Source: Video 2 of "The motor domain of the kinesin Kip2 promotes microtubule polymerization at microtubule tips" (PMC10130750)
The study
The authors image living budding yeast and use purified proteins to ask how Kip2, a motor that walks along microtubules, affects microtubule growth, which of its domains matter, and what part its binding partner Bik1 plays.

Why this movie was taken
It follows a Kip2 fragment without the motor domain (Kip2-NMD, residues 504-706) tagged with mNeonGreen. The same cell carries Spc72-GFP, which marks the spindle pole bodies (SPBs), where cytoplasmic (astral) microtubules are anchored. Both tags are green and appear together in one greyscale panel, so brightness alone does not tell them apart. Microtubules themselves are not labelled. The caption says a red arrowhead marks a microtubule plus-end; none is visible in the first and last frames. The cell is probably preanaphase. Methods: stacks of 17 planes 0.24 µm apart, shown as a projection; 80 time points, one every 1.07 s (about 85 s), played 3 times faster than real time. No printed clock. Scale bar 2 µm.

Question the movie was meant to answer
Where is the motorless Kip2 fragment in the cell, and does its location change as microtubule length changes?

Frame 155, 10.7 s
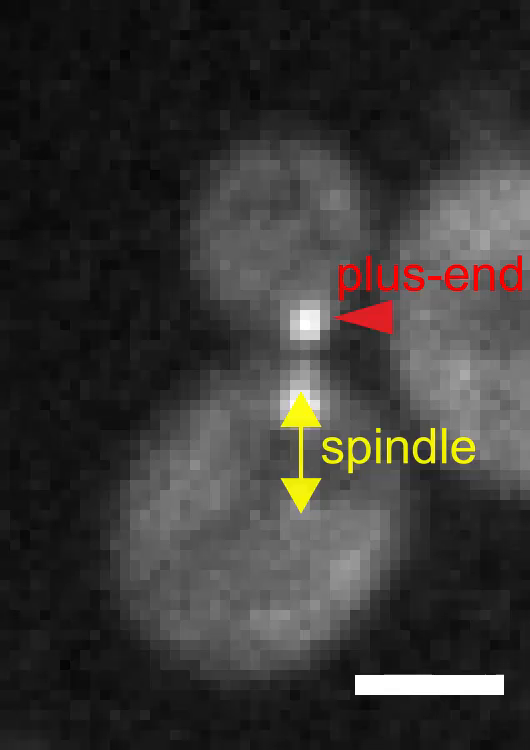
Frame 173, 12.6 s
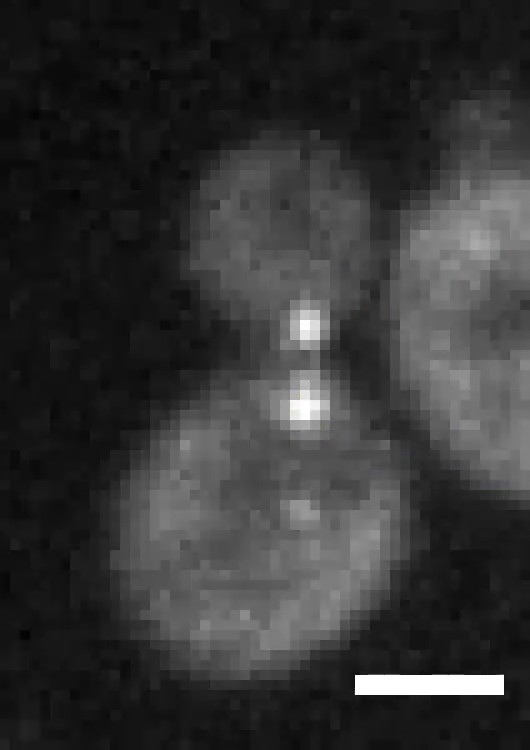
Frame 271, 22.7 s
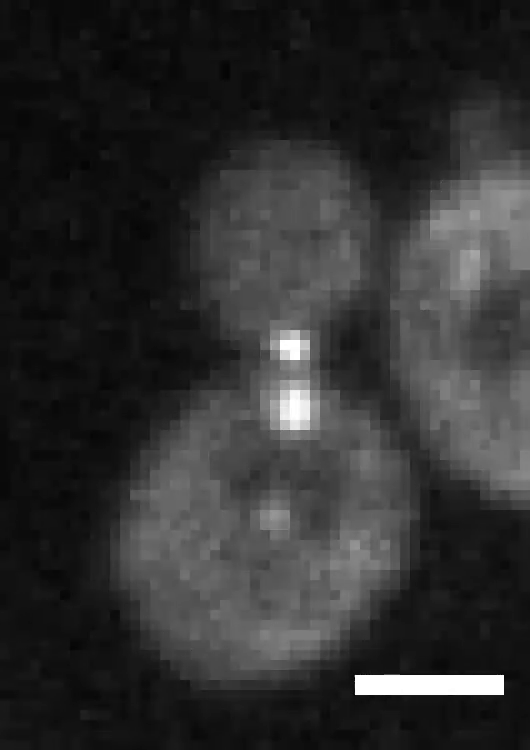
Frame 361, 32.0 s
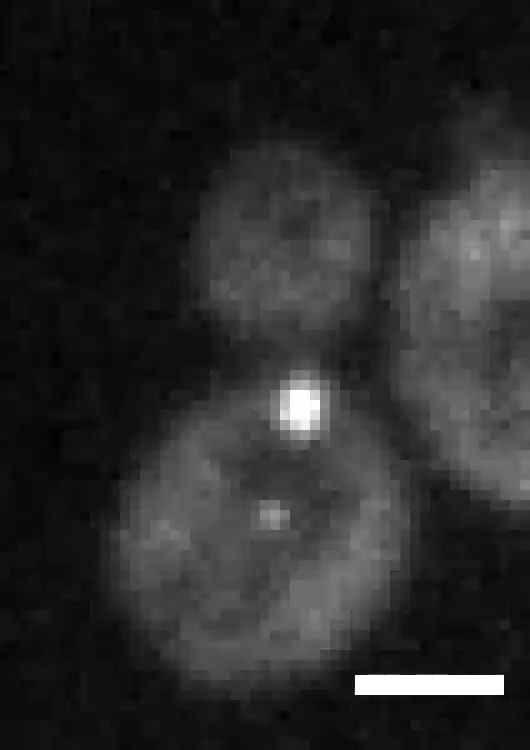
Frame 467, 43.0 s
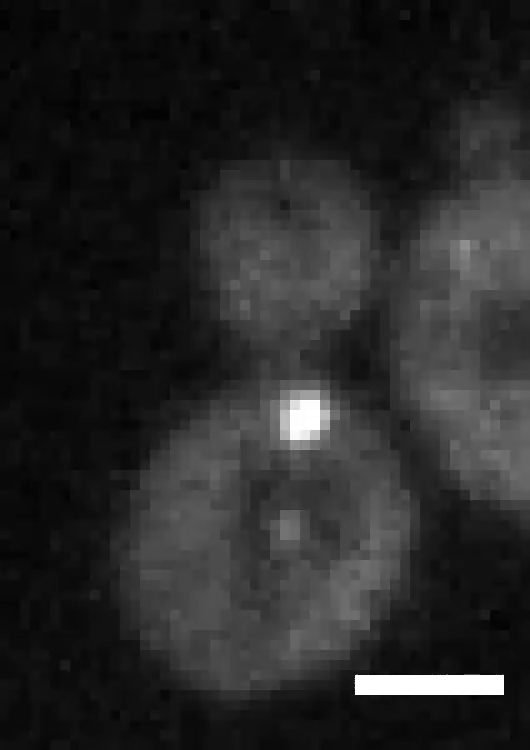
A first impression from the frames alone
Motorless Kip2 fragment follows a shrinking plus-end back to the pole. Seen: the plus-end focus stays compact while its gap to a nearly fixed SPB closes from about 1.1 µm to nothing between about 19 and 32 s, with no obvious trail left in the neck. Known: the fragment has no motor, so it cannot walk outward to keep up with the end, and shrinking ends lack the GTP-tubulin cap that many tip trackers need. Inference: a partner that stays on shrinking ends (Bik1 is the obvious candidate), direct binding to the lattice or curled ends, or pairing with endogenous Kip2 could hold it. This separates staying at the tip from motor-driven delivery.

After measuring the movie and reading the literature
Motorless Kip2 piece rides shrinking microtubule end
In one cell, a piece of the yeast motor Kip2 that cannot walk stays at what is very probably the end of a shrinking microtubule, which the source paper already states, shows in a figure built from this movie, and explains by the partner protein Bik1.

Not tested here: tubulin and Bik1 are unlabelled, no Bik1-free shrinking event was filmed, and nothing was photobleached. The claim rests on 1 event in 1 cell.

The retreat is real. A bright focus sits at the bud neck about 1 µm from the neck-facing spindle pole body for some 10 s. It then closes from 0.98 to 0.38 µm between 9.6 and 21.4 s and merges. The rate is 2.7 ± 0.2 µm/min, or 2.3 ± 0.2 using only gaps above the paper's length limit; synthetic spot pairs show the fit is accurate over this range. After drift correction the far focus moves 0.74 µm and the pole 0.14 µm in the same direction. The reader's times are wrong because the movie opens on a held still: the event spans about 8.6 to 23.5 s.

The focus is compact, and narrower along the axis during retreat than before it. But it dims: fitted, bleach-corrected signal falls about 6% per second. 'No obvious trail' cannot be upheld as a result, since a planted trail of 40 grey levels was barely detected.

The paper's other experiments supply most of the explanation. Pairing with intact Kip2 is ruled out because the strain has none. Direct binding is unlikely, since the purified fragment shows no detectable binding to tubulin or Taxol microtubules but binds Bik1 through its tail. Foci fall from 100% of cells (n = 211) to 0% without Bik1 (n = 77) or the tail (n = 118), and stay at 100% without Kip3 (n = 159). Bik1 itself marks shortening ends, with or without Kip2. I infer that Bik1 holds the fragment as the microtubule shortens. One result complicates this: motor-dead full-length Kip2, which keeps the tail, reaches poles but not plus-ends. Tilting, or sliding on an intact lattice, is unlikely but not excluded in this cell. Video 1 shows a similar retreat for a motor-bearing chimera, so it does not replicate the motorless case.

The finding is not new. The paper says the fragment tracks 'both growing and shrinking' ends, cites this video and prints this very event as Fig. 4 C. For Kar9, Bik1-assisted tracking of shrinking ends is also published. What is left is the rate and the dimming of a single event. Whether molecules are held, shed or exchanged would need photobleaching. The first reader picked the movie's intended result and guessed the right partner; two of its listed alternatives are answered in the paper.

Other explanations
1. Pairing with endogenous Kip2: about 1%. For: Kip2 is a dimer. Against: the listed strain has kip2Δ::Kip2-NMD-mNeonGreen and no full-length Kip2.

2. Direct binding to lattice or curled ends: about 3%. For: shrinking ends not tested in vitro. Against: no detectable binding to tubulin or Taxol microtubules; foci lost in bik1Δ, 0 of 77 cells by the plotted percentage.

3. Microtubule of constant length tilts in depth: about 4%. For: projection; unlabelled tubulin. Against: the tip retreats along the neck axis, the projected spindle length is nearly constant, and the speed fits shrinkage. A constant spindle does not itself fix the astral microtubule's angle.

4. Focus slides along an intact lattice (for example with dynein): about 4%. For: unlabelled tubulin; no tip marker left to check; the trail test is insensitive. Against: no second focus stays at the old end; speed fits shrinkage. Not excluded by this movie.

5. Second SPB, drift or splice artefact: under 1%. The faint far SPB is visible, drift is small, time points are distinct.

Held molecules or rapid exchange: undecided. Dimming argues against full retention.

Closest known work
PMC10130750 (source; opened): nearest. Same cell, same claim, Bik1 explanation. Left over: this event's rate (2.3-2.7 µm/min) and the dimming of the tip, from 1 event.

PMC9859758 (opened): Kar9-mNeonGreen tracks shrinking astral ends, helped by Bik1 as part of a tip condensate. Same behaviour and partner, different cargo.

PMC6754230 (opened): Bik1-3xGFP follows ends through growth and shrinkage (2.0 ± 1.4 µm/min, n = 409 phases); full-length Kip2, not the fragment.

PMC11782662 (abstract only): Bik1 phase separation in general.

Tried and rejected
My earlier statement that the tip shows no steady signal loss is withdrawn: separate-width fits show a fall, and the fixed-radius sum was contaminated by the pole. My earlier 'no trail' is downgraded to untested after the synthetic trail was barely detected. Drift and bleaching were measured and do not make the event. Two-spot fits from 22.5 to 46 s and after 61 s attach the second spot to background (gaps above 0.8 µm) and were discarded. At about 47-60 s the second spot improves the fit only modestly (2-41 units against about 200 for the clear event), so growth tracking is not claimed. The fixed-box total after about 65 s was discarded because the bright spot leaves the box. The first time point's spindle length is a mis-detection. Video 1 fits after about 22 s were discarded, spots merged.

